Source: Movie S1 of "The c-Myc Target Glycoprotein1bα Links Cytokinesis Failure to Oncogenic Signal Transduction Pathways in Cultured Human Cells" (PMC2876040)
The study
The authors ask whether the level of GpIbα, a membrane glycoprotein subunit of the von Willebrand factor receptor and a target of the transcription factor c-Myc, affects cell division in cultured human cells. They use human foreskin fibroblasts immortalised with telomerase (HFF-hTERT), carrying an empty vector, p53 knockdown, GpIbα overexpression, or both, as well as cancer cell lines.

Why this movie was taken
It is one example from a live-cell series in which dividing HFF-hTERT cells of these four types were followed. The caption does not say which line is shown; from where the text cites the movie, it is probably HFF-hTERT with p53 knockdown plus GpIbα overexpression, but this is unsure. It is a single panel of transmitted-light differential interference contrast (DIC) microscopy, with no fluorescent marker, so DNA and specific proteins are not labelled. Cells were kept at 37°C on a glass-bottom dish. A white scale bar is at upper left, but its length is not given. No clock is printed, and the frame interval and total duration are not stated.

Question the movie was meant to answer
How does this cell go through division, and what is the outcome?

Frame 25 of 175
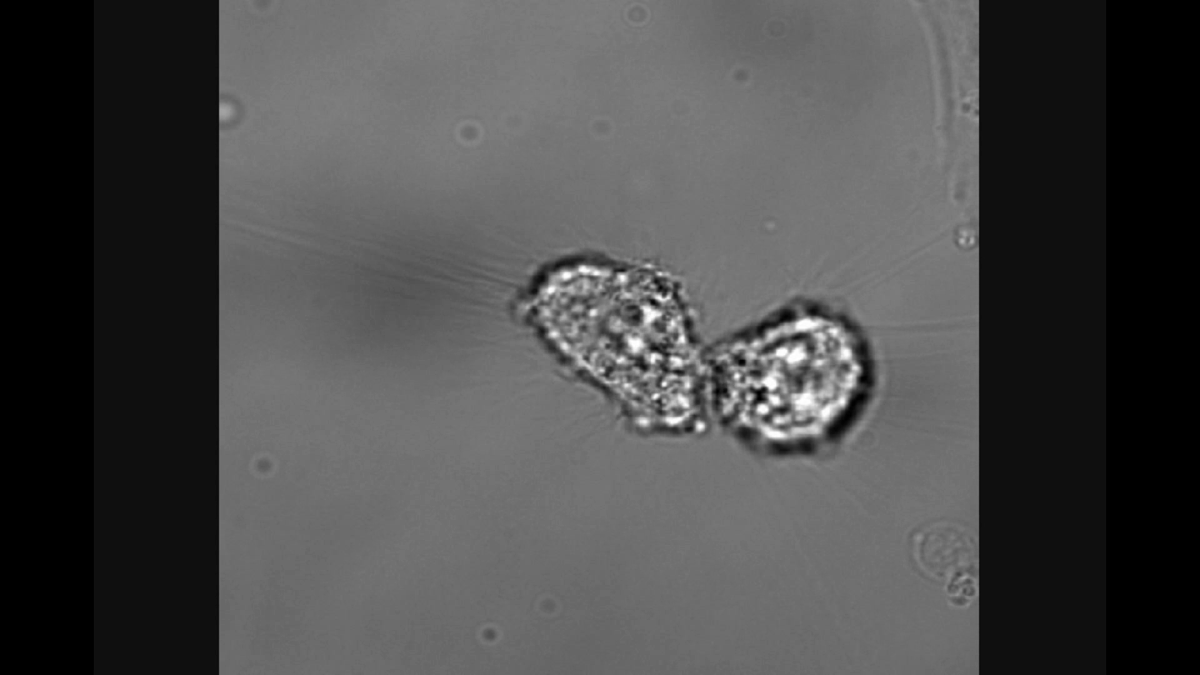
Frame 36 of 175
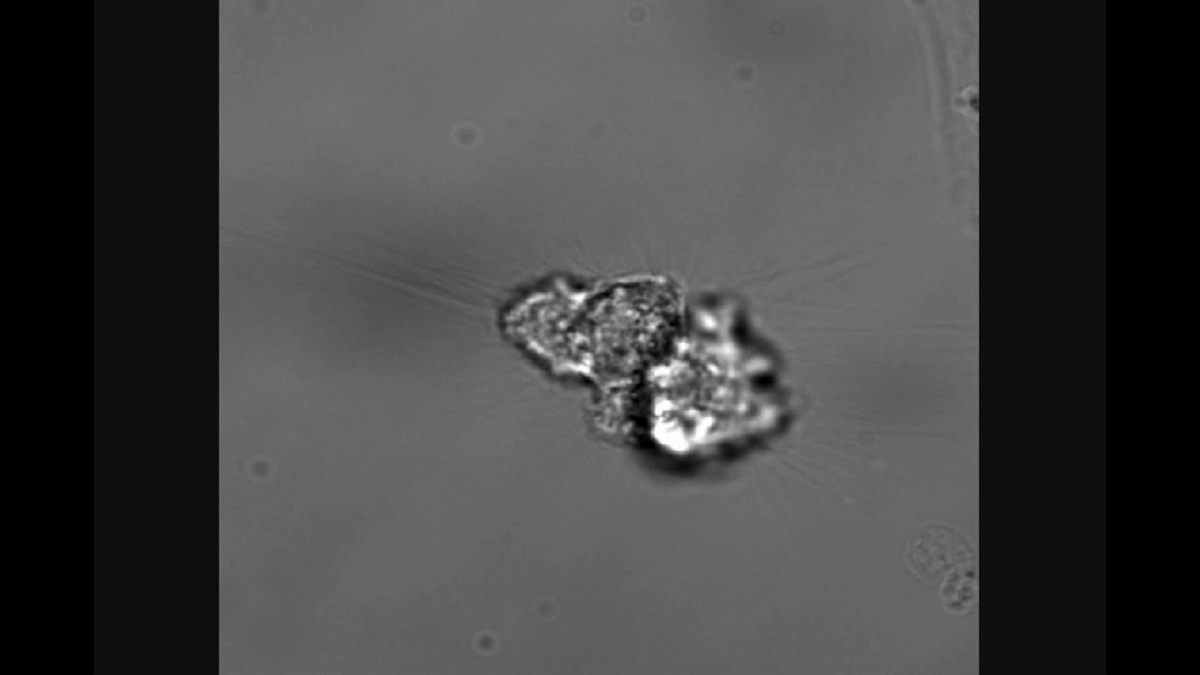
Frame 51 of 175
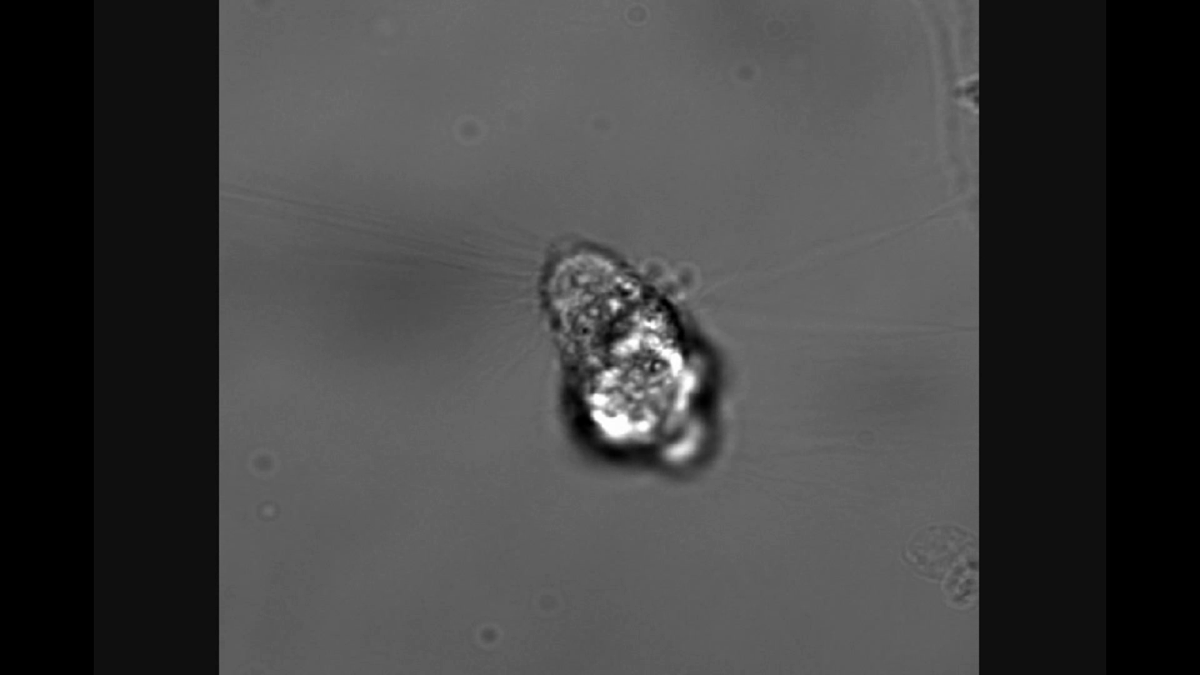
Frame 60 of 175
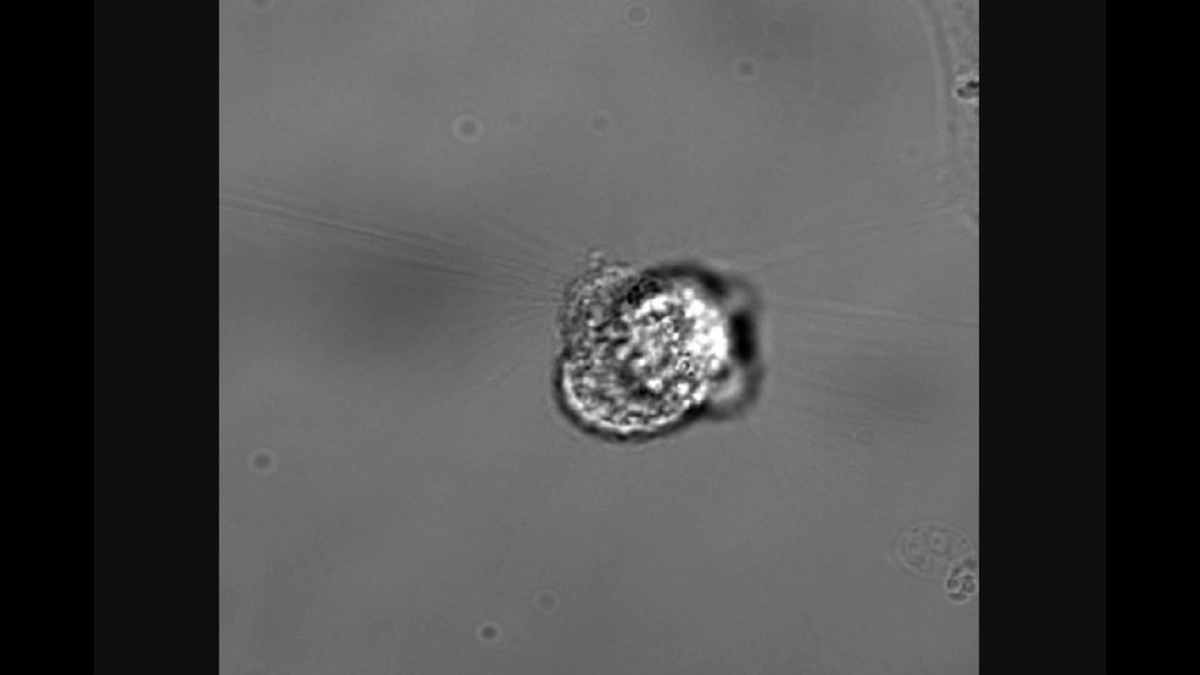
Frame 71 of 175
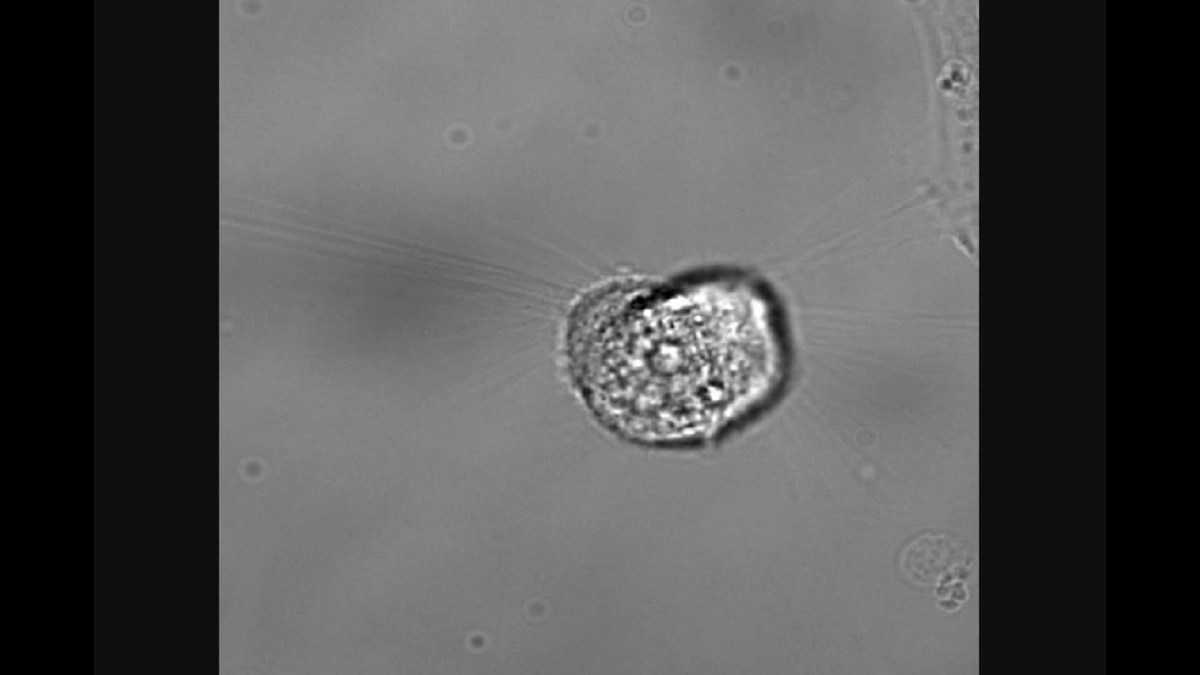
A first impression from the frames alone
A deeply cleaved cell collapses to a nearly round body before it respreads. Seen: two near-equal bodies with a cleft (25) bleb and draw together (36), compact (51), round up (60) and put out one lamella (95). Known: unbalanced polar contractility or weak membrane-cortex linkage can destabilise a furrow in other cells. Inference: cytoplasm flowed back through an open bridge and the cell became one. The order, with contraction and lifting before any visible loss of the boundary, is more informative than the failed outcome because it suggests the pole cortex or substrate grip was at fault rather than the ring. Two stacked daughters remain possible.

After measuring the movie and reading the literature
A nearly divided cell blebs and pulls back together
In one filmed human fibroblast that had almost split into two, the halves blebbed and drew back together to about the footprint before division, then spread as what looks like one cell with two nuclei, a failed division of a kind the source paper already describes.

The tests that would settle the mechanism could not be run: no membrane, DNA, myosin or adhesion marker exists in Movie S1, and an attempt to detect a remaining boundary automatically failed on its own positive control. What follows concerns one cell.

That cell does what the first reader described. It cleaves deeply into two bodies, blebs, draws together, rounds up and puts out one lamella. The movie is a slideshow of 15 images, so the episode covers seven time points at an unknown interval. Relative to the round mitotic cell, the footprint rises to 1.33 when cleaved, falls to 0.94, and exceeds 3 after spreading. Neither of the two successful divisions shows a collapse. There is no second failure to compare, and no measured control trace, because segmentation of Movie S2 failed.

Late furrow regression to a binucleate cell is most likely, about three in four. The outline is smooth and single at 85, two nuclear regions then share one broad cell without parting, and the authors score it binucleated. Two stacked sisters remain at about one in five: inner edges persist at 38-62, a seam lies between the nuclei at 143-167, and true sisters in S2 also look merged at image 50 before they part.

The inference that the order points to the poles or grip rather than the ring is not supported. Overlap hides the boundary when it would open. S2 also shows small blebs, so blebbing alone does not foretell failure. The evidence for lifting is weak: field focus is constant, but the right side was already blurrier when cleaved (1.42) and barely changed at 38 (1.47). The source ties blebbing to filamin A and RhoA faults and finds furrow proteins misplaced; failure is rarer without the filamin-binding domain. These fit a ring fault as well.

The source already counts blebbing and polar contraction in fixed cells and names them abortive contraction. The nearest outside paper shows polar blebbing, regression and reunion of daughters live in CLIC1/4 knockout cells; fibroblasts on soft gels also fuse late. What remains is one live shape sequence in one fibroblast of unstated genotype. A membrane marker filmed quickly would show one cell or two; relaxing the poles after furrowing would test cause.

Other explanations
1. Two daughters stay separate, stack and spread together: about 22%. For: inner edges at 38-62; the seam and left-hand notch at 143-167; S2 sisters look merged at image 50. Against: smooth outline at 85-108; by eye the seam does not reach the margins; no parting by 167, whereas S2 sisters have an edge-to-edge boundary by 97 and then part; authors' binucleate score. The ridge test did not help either way. 
2. Weak or mislocalised ring or RhoA, blebbing secondary: about 35% as main cause, if regression. For: furrow proteins often missing and RhoA asymmetric in the source; 80.8% of cells with abnormal filamin A bleb; RhoA deficiency also causes blebbing; failure by DIC falls when the filamin-binding domain is deleted (about 3.5% against 9%). Against: the furrow is deep at 27. 
3. Loss of substrate grip as main cause: about 8%. For: fibroblasts on soft gels form midbodies and then fuse; detached fibroblasts can regress. Against: blur asymmetry hardly rises between 27 and 38; the cell respreads on the same glass. 
4. Light or handling stress: about 10%. Not excluded; the cell survives. 
5. Focus or splice artefact: under 3%. Normalised field sharpness is constant and background features persist.

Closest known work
Nearest outside the source: PMC6933522 (opened). CLIC1/4 double-knockout cells bleb abnormally at the poles, form furrow and midbody, then regress, with 'reunion of daughter cells', seen live. Same: blebbing with late regression to a multinucleate cell. Different: cause and cell line. 
PMC2876040 (opened, source): same movie, failure outcome, blebbing and polar contraction counted in fixed cells. 
PMC4571092 (opened): dermal fibroblasts on soft gels form midbodies, then fuse; no blebbing in the passages read. 
PMC6702736 (opened): detached BJ fibroblasts, regression after re-adhesion. 
PMC8065111 (opened): polar actin must be lost for division; forcing it raises multinucleation but lowers polar blebbing, so it does not match blebbing here. 
PMC3742740 (opened): ZO-1/integrin at the furrow, an adhesion mechanism. 
Polar-contractility oscillation work that I recall was not found or opened and is not used. 
Left as new: only the live shape sequence and area trace of one fibroblast.

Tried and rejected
Bleb timing and kinematics: only 15 images, no interval. 
Ridge detection of a remaining boundary: it also failed to mark the visible sister boundary in Movie S2, so its miss in S1 counts for nothing. 
Segmentation of S2 merged the cell with neighbours, so S2 was compared by eye and no area trace exists for a control. 
Half-cell blur as proof of lifting: the right side was already blurrier in the round cell (1.13 and 1.06) and at 27 (1.42), so the 1.47 at 38 is weak, and the asymmetry is gone by 50 (1.08). 
Drift by phase correlation: up to 15 px in one axis on nearly blank background, not trusted. 
Micrometre scale: bar length not given.

